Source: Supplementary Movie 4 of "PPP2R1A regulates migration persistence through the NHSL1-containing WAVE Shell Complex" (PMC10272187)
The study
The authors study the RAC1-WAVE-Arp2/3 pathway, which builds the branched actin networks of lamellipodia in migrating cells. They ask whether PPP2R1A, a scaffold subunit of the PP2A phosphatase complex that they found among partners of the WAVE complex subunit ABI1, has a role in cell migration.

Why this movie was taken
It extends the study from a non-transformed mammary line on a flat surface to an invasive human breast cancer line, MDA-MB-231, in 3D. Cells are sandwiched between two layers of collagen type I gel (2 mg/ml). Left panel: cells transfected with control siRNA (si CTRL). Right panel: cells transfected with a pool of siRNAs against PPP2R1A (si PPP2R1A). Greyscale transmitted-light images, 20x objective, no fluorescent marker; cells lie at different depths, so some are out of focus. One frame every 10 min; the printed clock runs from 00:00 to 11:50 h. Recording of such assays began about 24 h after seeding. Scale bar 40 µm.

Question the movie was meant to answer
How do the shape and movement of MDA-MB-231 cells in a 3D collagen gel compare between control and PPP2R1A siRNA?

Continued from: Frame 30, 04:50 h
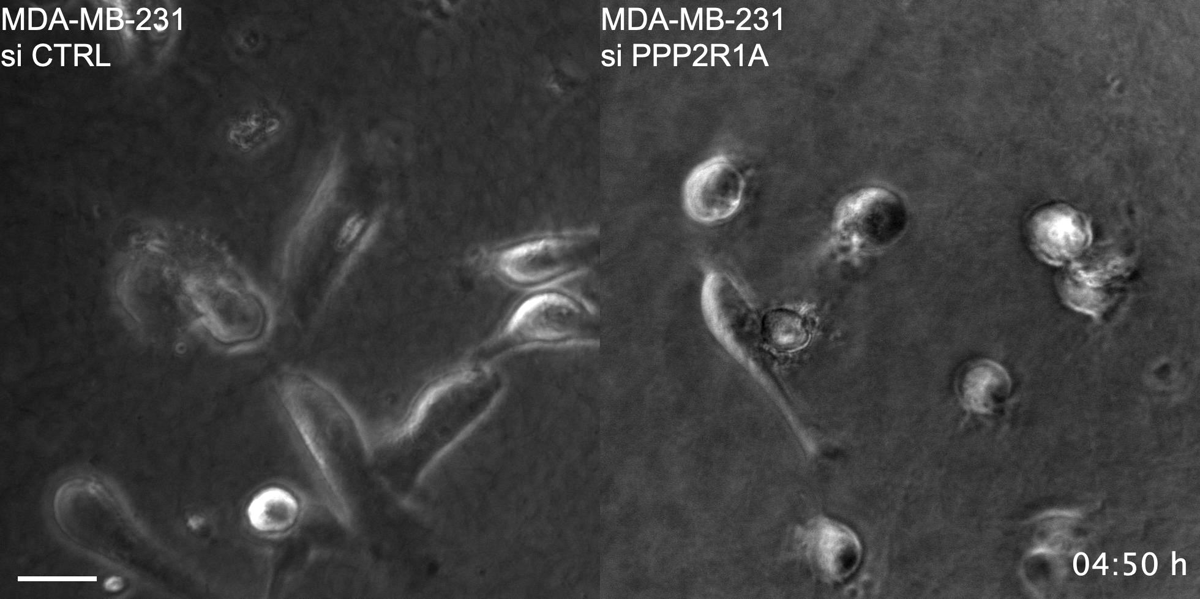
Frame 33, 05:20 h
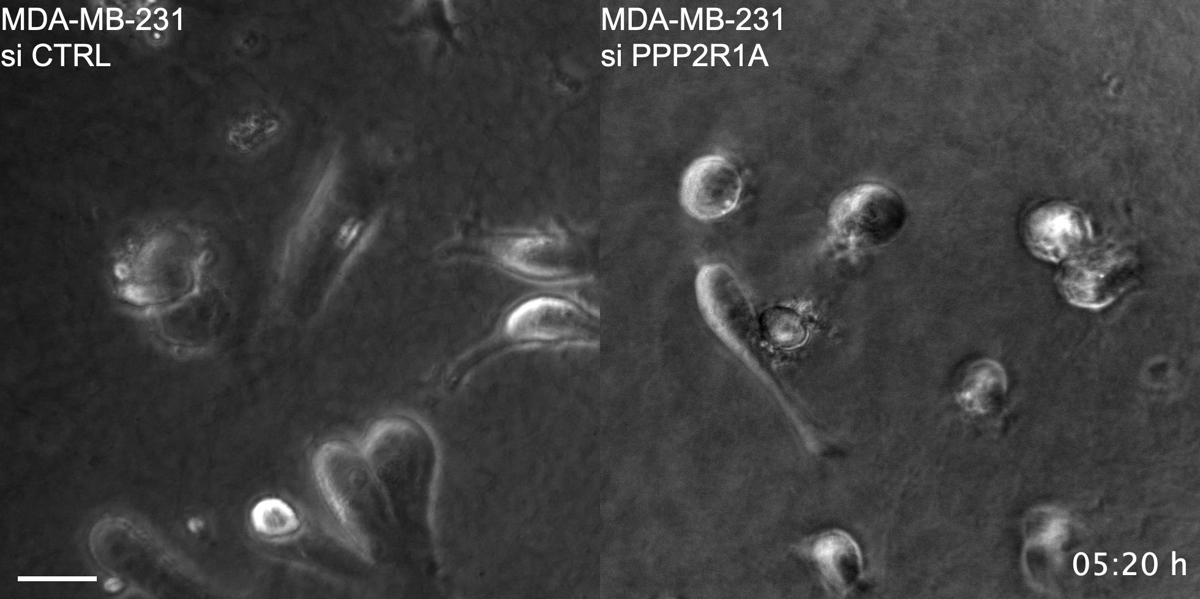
The control cells now hold one polarity long enough to travel. The spindle cell retracts its upper end by about 30 µm in 10 min, losing contact with the compact pair, then glides on beside the widely spread cell, whose rear advances more evenly by about 40 µm. Both keep smooth domed rears behind long flanks pointing toward the near edge, as does the cell already leaving there. Protrusion and collagen grip ahead, coordinated with actomyosin release behind, probably drive this, though the fronts are hard to see. The bright round cell beside them keeps feeding a thin sheet along the gel as its body shrinks. The pair's lower cell extends about 20 µm into the space the spindle cell vacated. The round cell lying over the flat one recoils roughly 25 µm by 05:20 and rounds up with blebs, uncovering its flat companion, so its calming was temporary.

Among PPP2R1A-siRNA cells, the lowest cell raises a bleb-like knob at 05:00 and withdraws it by 05:20. The spindle-shaped cell stays anchored, the phase-dark swelling persists and the others barely move, so surface activity still lacks sustained displacement.

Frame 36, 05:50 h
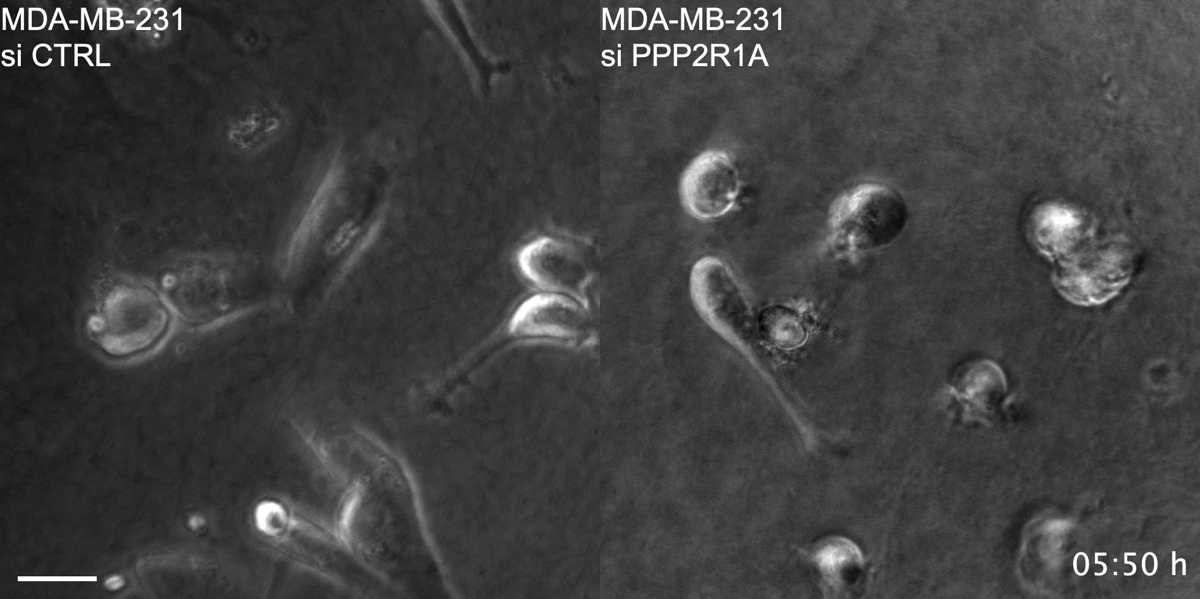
Control cells that travelled together now part. The two domed rears first blur into one broad dome at 05:30. One bright, curved rear, most likely that of the widely spread cell, then advances a further 20 µm or more toward the near edge, while the margin around it, probably the spindle cell's, opens into strands pointing back the way the cells came. So one polarity is sustained and the other is failing. The strands may be a new protrusion or tethers left by retraction. The cell leaving at the near edge keeps gliding, and the bright round cell now has a clear process along which its body seems to drain, its refractile part down to about 17 µm.

The round and flat cells lie side by side again. The round one draws away, while the flatter one extends about 35 µm to meet the upper neighbour's tip, probably by actin-driven protrusion along collagen. In the compact pair, the upper cell retracts its process and rounds, and the lower lengthens its knobbly-tipped one by about 20 µm.

PPP2R1A-siRNA cells put out only short, irregular projections at their margins, and the spindle-shaped cell stays anchored. Protrusion persists but remains small and yields little displacement.

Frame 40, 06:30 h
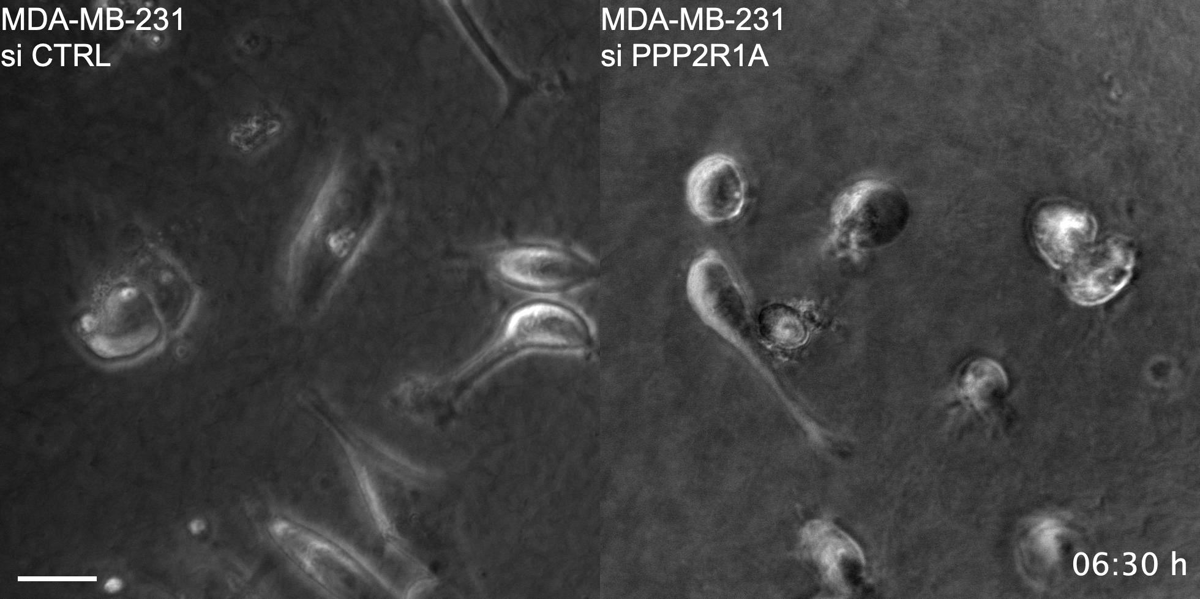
Control cells near the edge of the field take different courses. The curved rear of the widely spread cell slides on and out of view by about 06:30, so its travel was sustained. The spindle cell above instead gathers its strands into a point by 06:20 while one flank splays outward; the tip moves only about 10 µm, so this looks more like an anchored end drawn tight than a fresh outgrowth. The bright round cell, compact since the start, empties into its process between 06:00 and 06:10 and becomes a spindle, showing that a round control cell can switch to the elongated mode within hours. The flat cell loses contact with the upper neighbour by 06:10 and pulls back about 45 µm in all, probably by adhesion failure and actomyosin contraction. In the compact pair, the rounded cell elongates to a spindle, and its partner's process spreads a broader, ruffled tip that creeps about 10 µm, consistent with branched actin.

The PPP2R1A-siRNA spindle cell edges its lower tip forward by only about 5 µm. A cell near the bottom edge sprouts an irregular taper at 06:00 and elongates; the others barely move.

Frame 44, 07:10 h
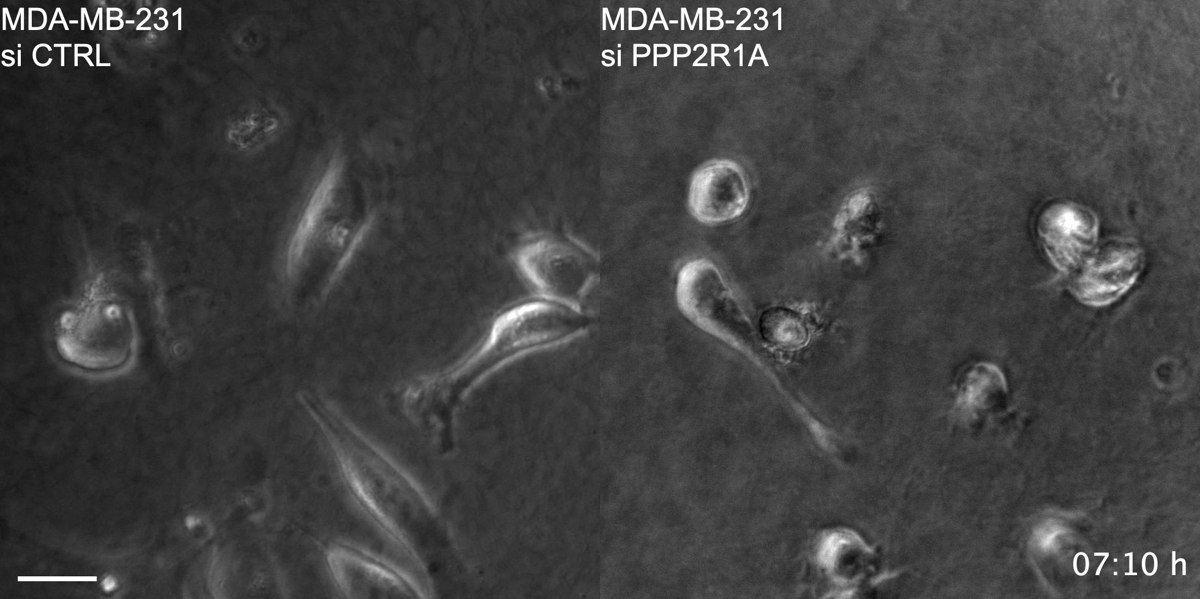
The control cells keep testing contacts and then releasing them. Near the near edge, the once-round cell, now a spindle, reaches about 20 µm back the way it came by 06:50, then pulls in roughly 50 µm by 07:10 and forms a smooth dome; weak grip on collagen followed by actomyosin contraction would explain this. The cell above it gathers its splayed flanks into a fuller spindle. In the compact pair, the upper cell loses its taper and rounds, while its partner forks its ruffled tip, adding a branch of about 20 µm as its body slims. Branched-actin assembly probably drives that fork. The round and flat cells draw apart, the round one gliding about 15 µm.

The dying-looking PPP2R1A-siRNA cell loses its phase-dark swelling, about 20 µm across, between 06:50 and 07:00, leaving a shrunken, lobed remnant. Shrinkage, then a swelling that persisted for nearly three hours, then sudden collapse fits lysis, as in apoptosis that ends in secondary necrosis (PMC6994697), better than a bleb retracting. The cell near the bottom edge rounds up again, so its elongation was transient, while the spindle-shaped cell keeps its lower tip anchored.

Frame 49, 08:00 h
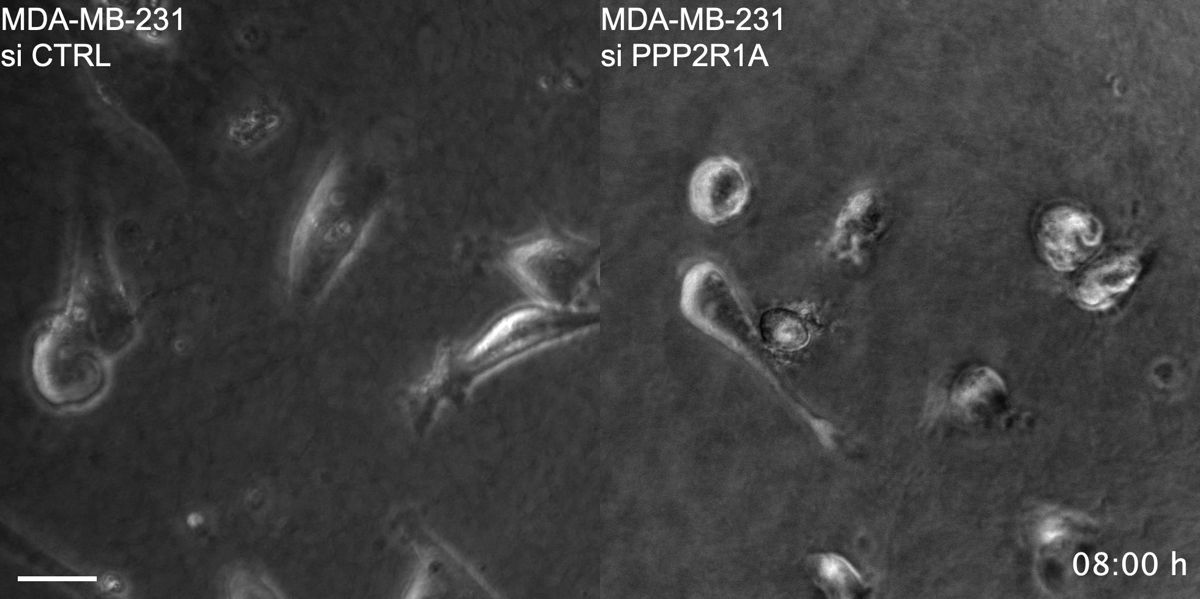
The control cells near the field's edge release their ends and travel out of view, consistent with a cycle of adhesion failure and actomyosin pulling. The long spindle's tip retracts about 70 µm within 10 min, rounding into a dome by 07:20 and tapering by 07:30 as the cell goes. A neighbour sends up a tapered extension and withdraws it by 07:50.

The round control cell glides about 20 µm while the flat cell beside it, seen nearly as a granular strand, opens out and sharpens a curved edge that abuts the round body by 08:00. In the compact pair, the lower cell's fork shortens by 07:30, is a knob by 07:40 and branches again by 08:00, while its rounded partner regains an angular shape and a short projection, suggesting repeated actin-driven probing.

PPP2R1A-siRNA cells remodel mostly in place. One raises a short side fan by 07:30, loses it and regrows it, and the spindle-shaped cell stays anchored. The collapsed remnant shows no further movement, as expected of a dead cell. Only the cell at the bottom edge shifts noticeably, by roughly 10 µm.

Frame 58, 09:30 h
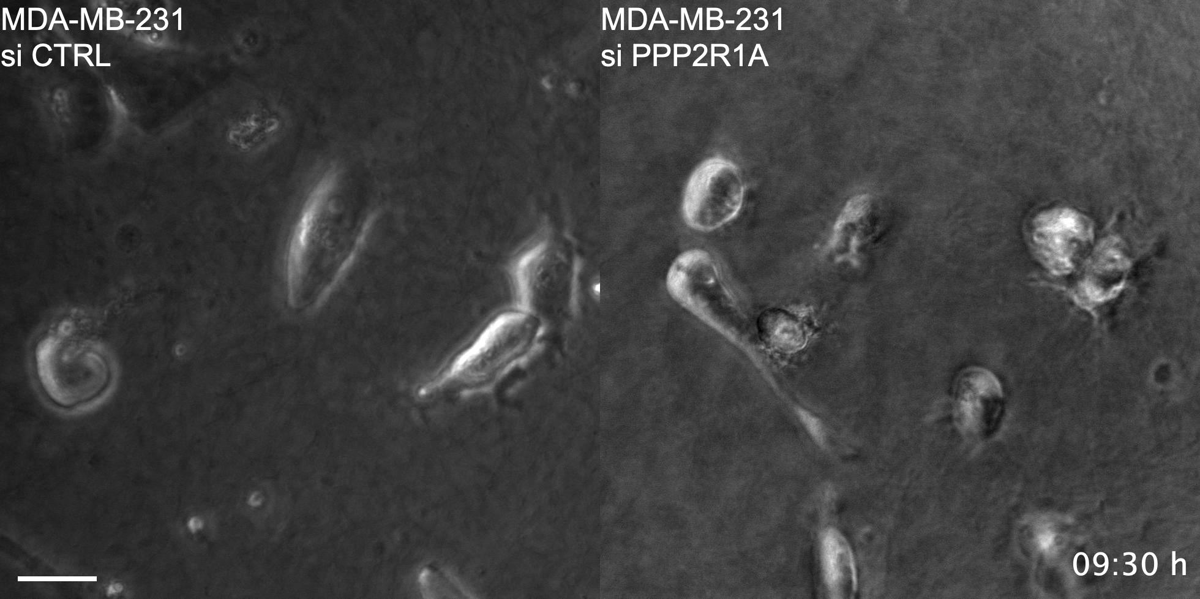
The flat control cell breaks contact with its round neighbour and migrates away, about 90 µm by 09:30, roughly 60 µm/h, while the round body stays behind beside a trail of granular material. From 08:20 the round cell's outline and inner texture stop changing, so it may be dead rather than merely resting. Meanwhile a cell at the top edge extends a process about 70 µm into the gel by 08:40, then withdraws it by 09:20. The flat cell travels beside it, so it may share a collagen track or be pulled along. In the compact pair, the lower cell loses its long process toward the panel edge within the last 10 min and ends in a dome, its opposite tip still in place. Adhesion failure under actomyosin tension probably explains this.

Among PPP2R1A-siRNA cells, the spindle-shaped cell holds its lower tip while its body shifts only about 7 µm away, and one cell of the touching pair sprouts short, fine projections. The cell at the bottom edge elongates abruptly, reaching roughly 25 µm further by 09:30, so fast extension remains possible; whether its body follows is unclear.

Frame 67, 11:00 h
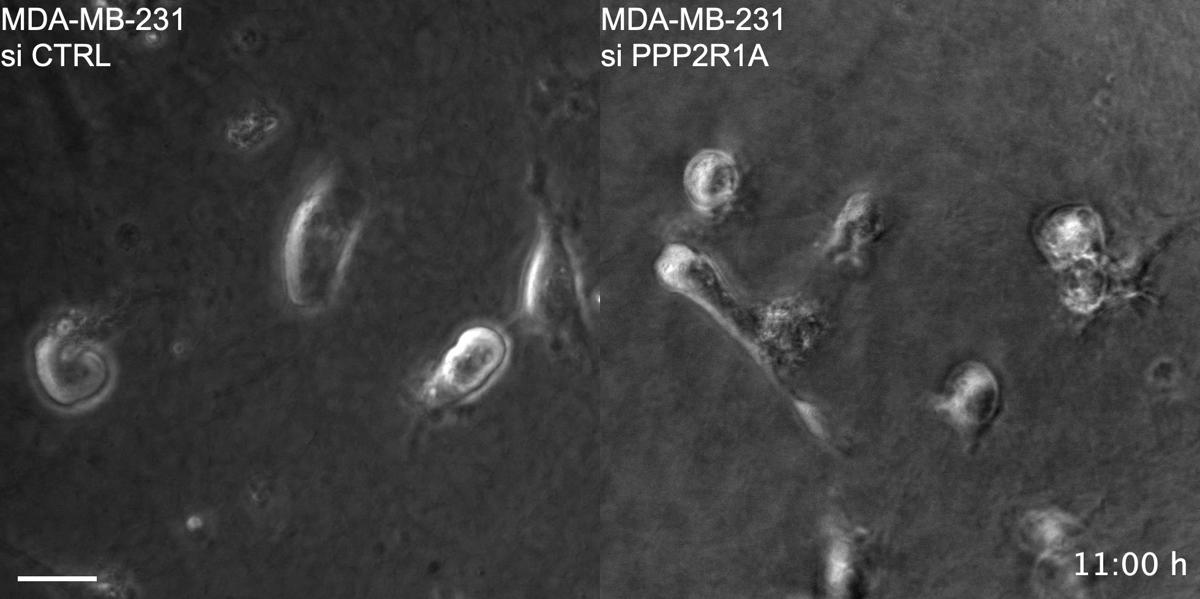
Control cells continue to break and remake grip. The flat cell and its companion leave past the top edge by 10:20, so that migration persisted. In the compact pair, contact breaks between 09:40 and 10:00. The lower cell shortens by about 20 µm into a smooth dome, its opposite end staying put but turning lobed, as actomyosin contraction against a held end would do. Its partner extends a thin, branched process of roughly 40 µm, then widens at its base until a thread nearly meets the lower cell again.

Among PPP2R1A-siRNA cells, the ragged cell beside the spindle, shrunken and almost unchanged since about 03:00, bulges a smooth sphere at 10:30 and is a spread granular mass by 10:40. Early rounding and blebbing, long stasis and final rupture fit apoptosis ending in secondary necrosis, the second such sequence here, though neither case links death to the knockdown. A round cell above the spindle blebs from one side between 10:20 and 10:50. The spindle slims; its thin tip stays put while its body and the swelling near the tip drift back by several µm. The bottom-edge cell retracts roughly 30 µm by 10:40 and partly re-extends, so its elongation was not sustained.

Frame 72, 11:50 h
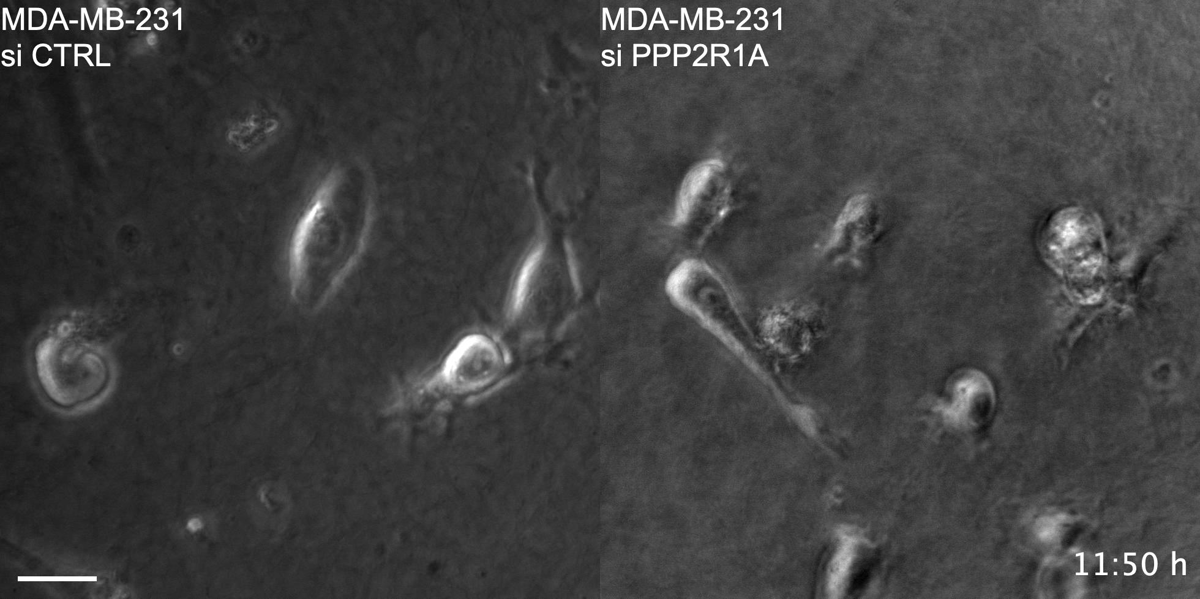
The control pair re-forms its contact while both cells protrude in place. The upper cell sends short branches from its base from 11:10, and by 11:50 they reach the lower cell; its far tip forks. The lower cell rounds its body but extends its lobed, previously held end by roughly 20 µm, so that end is protrusive, not just an anchor. Branched-actin assembly probably drives this. The curved control cell above closes into a lens and barely travels, so control motility varies. The isolated round cell is still frozen and is probably dead, so it says little about motility.

Among PPP2R1A-siRNA cells, the round cell that was blebbing sprouts a taper by 11:10 and elongates with a rough margin, and the touching pair extends branched strands by about 20 µm. The spindle's body reverses about 10 µm toward its held tip, probably by contraction. The bottom-edge cell shuttles back and forth.

Over the movie, knockdown cells that survive travel less than controls but keep protruding. This fits weaker productive protrusion or traction, though few cells, variable knockdown and cell death limit that inference.

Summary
MDA-MB-231 cells move through collagen by extending protrusions, gripping fibres and pulling with actomyosin, then releasing the grip. Control cells probably ran this cycle repeatedly but irregularly. One jumped about 45 µm between 01:30 and 01:40; a flatter cell beside it drew out a long taper that recoiled by 03:20, as the jumped cell blebbed. Others withdrew one end from 03:30 to 03:50, re-extended by 04:10, then glided behind domed rears from 04:50 to 05:20. The widely spread cell left the field by about 06:30, while its spindle neighbour reversed before leaving too. A bright round cell, compact for hours, turned into a spindle by 06:10 and left by about 08:00. The flat cell travelled about 90 µm by 09:30 and left by 10:20. A lens-shaped cell stayed, and the jumped cell was frozen from 08:20, probably dead.

Most PPP2R1A-siRNA cells were round at the start and remodelled their margins almost in place. The spindle-shaped cell lengthened slowly, with modest shifts of its body. One round cell shrank, swelled phase-dark at 04:10 and collapsed at 06:50–07:00; another shrank early and ruptured at 10:30–10:40. Both probably died. By 11:50 several survivors bore tapers or branched strands. Actin, adhesions and RAC1 activity were not visible.

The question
The movie answers partly. Control cells are more often elongated or broadly spread, change shape on a large scale and travel further; several leave the field. Most PPP2R1A-siRNA cells are compact with small, irregular protrusions, and survivors end within roughly 20 µm of their starting positions; compare 00:00, 04:50 and 07:10. In other work MDA-MB-231 cells are elongated at 1 and 3 mg/ml collagen and become round with bleb-like extensions at 6 mg/ml (PMC11327030), so roundness at 2 mg/ml is not the expected shape. The difference is not absolute: a long knockdown spindle persists to 11:50, other knockdown cells protrude late, and some control cells barely move.

Reduced productive protrusion or traction fits this and is compatible with a role for PPP2R1A in migration. In the study's companion 2D movie, the PPP2R1A-siRNA MCF10A cells are also more compact than controls. However, one field per condition, no tracks, unknown knockdown per cell, probable deaths and differences in depth leave the effect's size and mechanism unsettled.

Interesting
1. Control cells often move by abrupt release, and a dome can be a rear or soon re-extend (03:10–05:20). Adhesion failure under tension may set direction as much as protrusion does. The jumps are clear; the mechanism is a guess. Image paxillin, myosin and collagen together, and partially inhibit myosin or Arp2/3.

2. The knockdown spindle extends its lower process by about 25 µm over the first three hours, then keeps that tip nearly in place to 11:50 while its body shifts only slightly. PPP2R1A loss might impair adhesion turnover or force transmission, not just protrusion. Confidence is low, as this is one cell. Measure adhesion lifetime and collagen displacement in many cells, with siRNA-resistant PPP2R1A as rescue.

3. At least two of about ten knockdown cells go through shrinkage, long stasis or swelling, and sudden rupture (00:30–07:00 and 00:30–10:40). Some immobility and rough margins may therefore reflect dying, not a migration defect. Death is likely; its link to the knockdown is unknown, since one control cell also froze. Add a caspase sensor and a membrane-impermeant dye, and track only survivors.

4. Knockdown cells sprout more tapers and branched strands late (11:10–11:50), suggesting that engagement with collagen is delayed, not absent; a round control cell also spread only after hours. Recovering expression or stress are alternatives. Confidence is moderate for the change, low for the cause. Record for longer with a knockdown reporter and actin and WAVE markers.

